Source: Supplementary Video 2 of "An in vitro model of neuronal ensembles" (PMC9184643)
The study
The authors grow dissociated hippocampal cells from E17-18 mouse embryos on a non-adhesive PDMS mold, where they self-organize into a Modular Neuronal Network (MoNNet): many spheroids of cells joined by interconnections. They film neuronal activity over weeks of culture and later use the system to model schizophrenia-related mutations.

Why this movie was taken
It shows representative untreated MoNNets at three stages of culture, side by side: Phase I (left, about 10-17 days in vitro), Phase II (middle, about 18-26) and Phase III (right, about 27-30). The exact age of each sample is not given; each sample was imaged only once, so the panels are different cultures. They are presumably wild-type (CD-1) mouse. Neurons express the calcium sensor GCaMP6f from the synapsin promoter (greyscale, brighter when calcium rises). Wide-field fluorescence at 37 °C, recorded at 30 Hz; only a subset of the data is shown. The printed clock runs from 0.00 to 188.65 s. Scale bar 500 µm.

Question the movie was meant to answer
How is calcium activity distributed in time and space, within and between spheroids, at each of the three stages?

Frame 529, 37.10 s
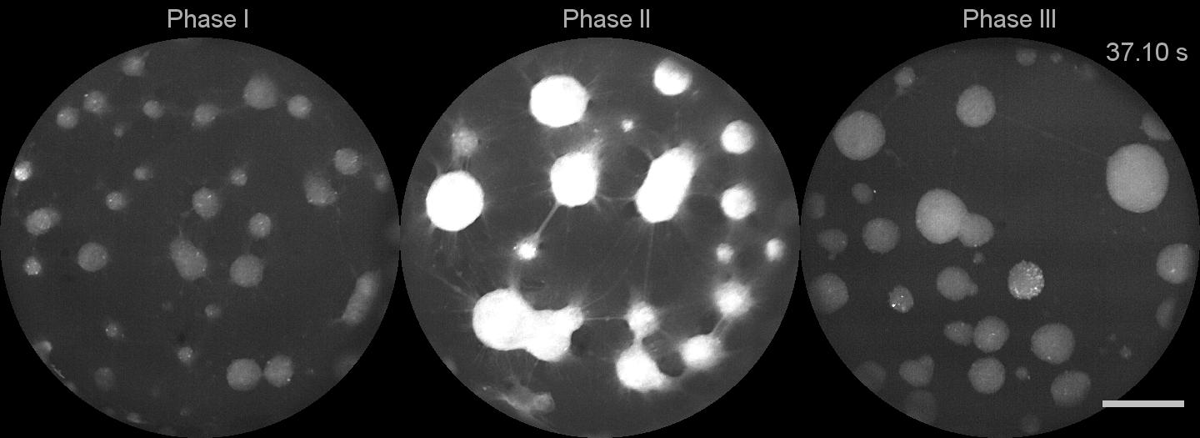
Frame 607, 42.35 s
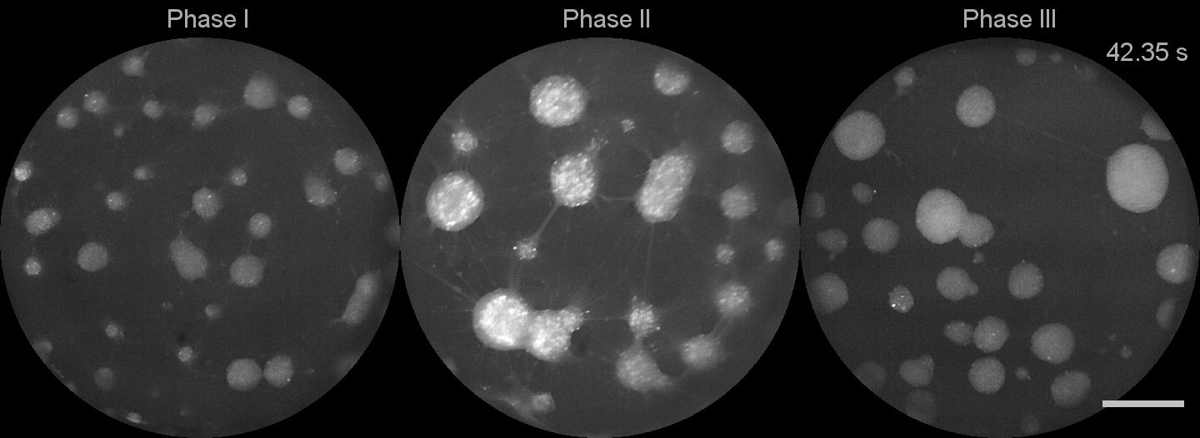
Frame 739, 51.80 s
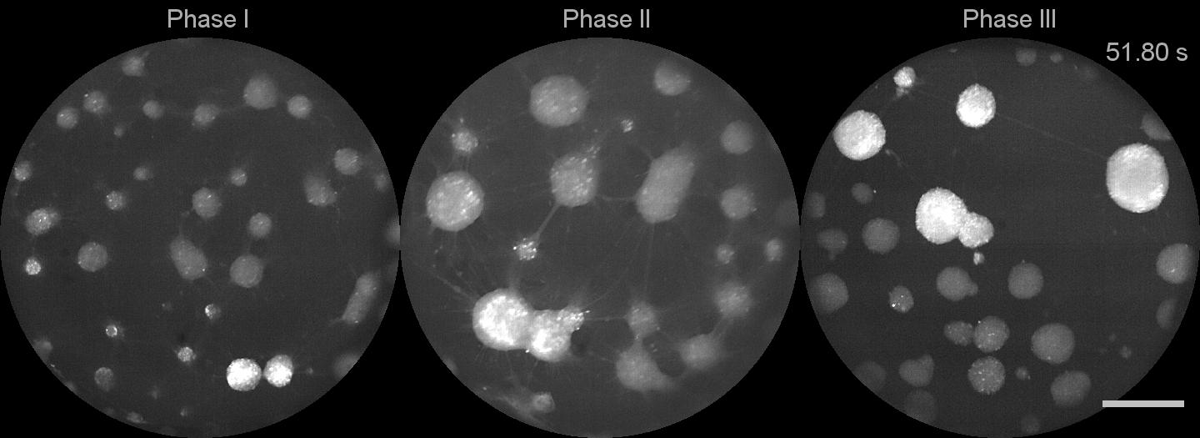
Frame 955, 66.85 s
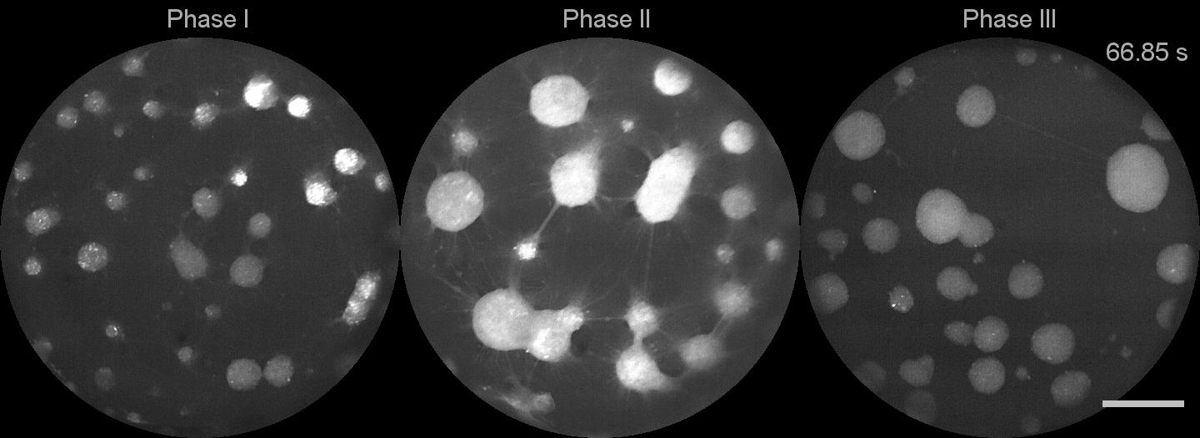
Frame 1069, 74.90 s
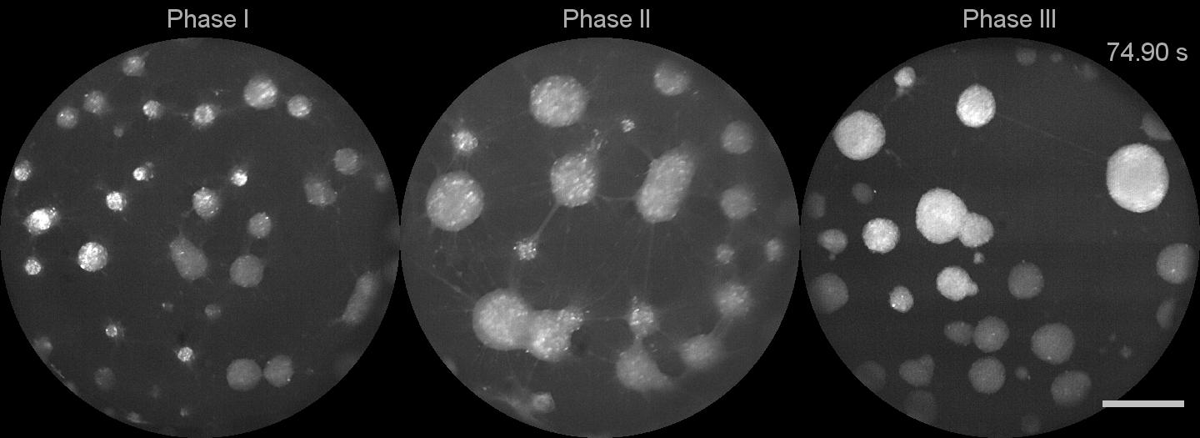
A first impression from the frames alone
One spheroid keeps a 32 to 35 s rhythm of its own and ignores every network burst around it. It fires alone near 35, 69, 104, 138 and 170 s and is visible alone at 37.10, 70.00 and 140.00 s. It stays dark in the 112–113 s lower burst, although spheroids close beside it saturate, and in the wide burst at 173 s. Network bursts fall at varied points in its cycle without an obvious reset. The near-regular interval suggests an intrinsic recovery clock, such as slow potassium current, vesicle recovery or pump current. Its isolation could mean no afferent axons, strong incoming inhibition, or bad timing. The last is unlikely to explain every miss, because bursts reach it at several phases. Only four intervals are available.

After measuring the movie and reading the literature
One neuron cluster keeps its own beat
In one mature mouse hippocampal culture, one ball of neurons fired five times about every 33 seconds and never with its neighbours, much as some unconnected balls do in the authors' own control movies.

In the Phase III culture, one mid-sized spheroid below and right of the fused pair behaves as if it were alone. It bursts five times, with onsets at 35.3, 69.4, 104.4, 137.8 and 169.9 s; the intervals are 34.1, 35.0, 33.3 and 32.2 s (CV 0.036). In 5 of 5 bursts no other spheroid peaks within 2 s, which holds for 1 of the 15 spheroids with at least three bursts. It joins 0 of 12 group or network events. The observation is right.

The tests that would show a missing connection (tracing, stimulation, bicuculline, longer recording) are not in the data. And the misses are unequal. In only seven of the twelve events does a nearby spheroid fire. Three of those seven, including both wide bursts among its lower neighbours, come within 8 s of its own burst, so it may simply have been spent. Three others, 12 to 25 s after its burst, argue against that as the whole answer.

It is not quite silent in shared bursts: it brightens by 2 to 6 units, against 100 in its own. The rise is smooth, follows its neighbours in time and occurs in other silent spheroids too. It scales well with nearby light at 112 and 47.9 s but weakly at three other events. Scattered light is likelier than real input.

Is the rhythm special? Among spheroids grown apart in agarose, 5 of 12 in Video 1 are as regular or nearly so (for example 23.9 s, CV 0.023, eight bursts); seven are looser, and 0 of 8 in Phase I are regular. So a spheroid without effective links, running its own burst-and-recover cycle, is the simplest account, at about 70%. The cellular cause of the interval is untested.

Cautions: there are four intervals, and a true CV of 0.10 would look this regular 6% of the time. The gap before the first burst was probably 40 s or more. Printed seconds may be 5% long (inference). In four cycles a network event falls about 25 s after its onset, which is unexplained and probably chance.

The passages read do not mention the rhythm, but Fig. 1e's Phase III graph appears to be this culture, with an edgeless dot where this spheroid lies. Images of Supplementary Figs 1 to 3 could not be seen. Clusters that 'fire independently' are known from PMC4154651, and self-bursting isolated clusters from PMC3010988. What is left as new is a single spheroid's near-regular beat inside a connected culture.

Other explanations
1. Refractoriness or bad timing in a linked spheroid: about 13%. FOR: three of the seven near misses, including both wide lower bursts, come 2.8 to 7.6 s after its own burst. AGAINST: three others come 12 to 25 s after, though 47.5 and 51.4 s recruited few or mainly upper spheroids; in other spheroids bursts can recur after 10 to 12 s.
2. Weak or subthreshold coupling, or net inhibition: about 14%. FOR: rises of 2 to 6 units, with weak scatter correlation at three of six events. AGAINST: smooth, also in other silent spheroids, no cell-sized flashes.
3. Hidden phase relation to the network: about 3%. FOR: events 24.6 to 25.3 s after its onset in four successive cycles (60, 94.7, 129, 162.6 s). This goes against 'varied points in its cycle'. AGAINST: found after the fact, hand-set event times, different spheroid groups, no known 25 s link; no test of it was run.
4. Artefact (drift, flicker, splicing): under 1%. One spheroid rises while the background does not.
Separately from these, the regularity itself may be partly chance (about 10%): four intervals and a probable longer first gap.

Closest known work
PMC9184643 (source, opened): separate spheroids burst with no global correlation; Fig. 1e has the unlinked node. Left as new: the near-regular interval of this one spheroid inside a connected culture.
PMC4154651 (opened), the nearest outside paper: in networks of cultured neuron clusters, some do not take part and 'either fire independently or remain silent'. Same: a non-joining, self-firing cluster. Differs: rat cortical clusters on glass; no interval regularity in the passages read.
PMC3010988 (opened): isolated clusters make network bursts by themselves, with long-tailed interval distributions. Same: self-contained bursting. Differs: smaller clusters, irregular intervals, which speaks against regularity as a general rule.
Search abstracts only, not opened: PMC5808224 (adapting oscillatory neurons generate periodic bursts); PMC7581002 (human cortical spheroids with rhythmic synchronized calcium oscillations).

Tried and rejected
Subthreshold response: time course, cell texture and proximity favour scattered light, though correlation is weak at three of six events. Avoidance of the network: 28% of circular shifts also give no overlap. Phase relation at 25 s: post hoc, left untested. Video 4 intervals: dropped, clock advances unevenly. The 62.7 s interval of other Phase III spheroids (CV 0.05): two intervals only, and shared. Video 2 Phase I intervals were cut off in the output and Phase II was not measured.

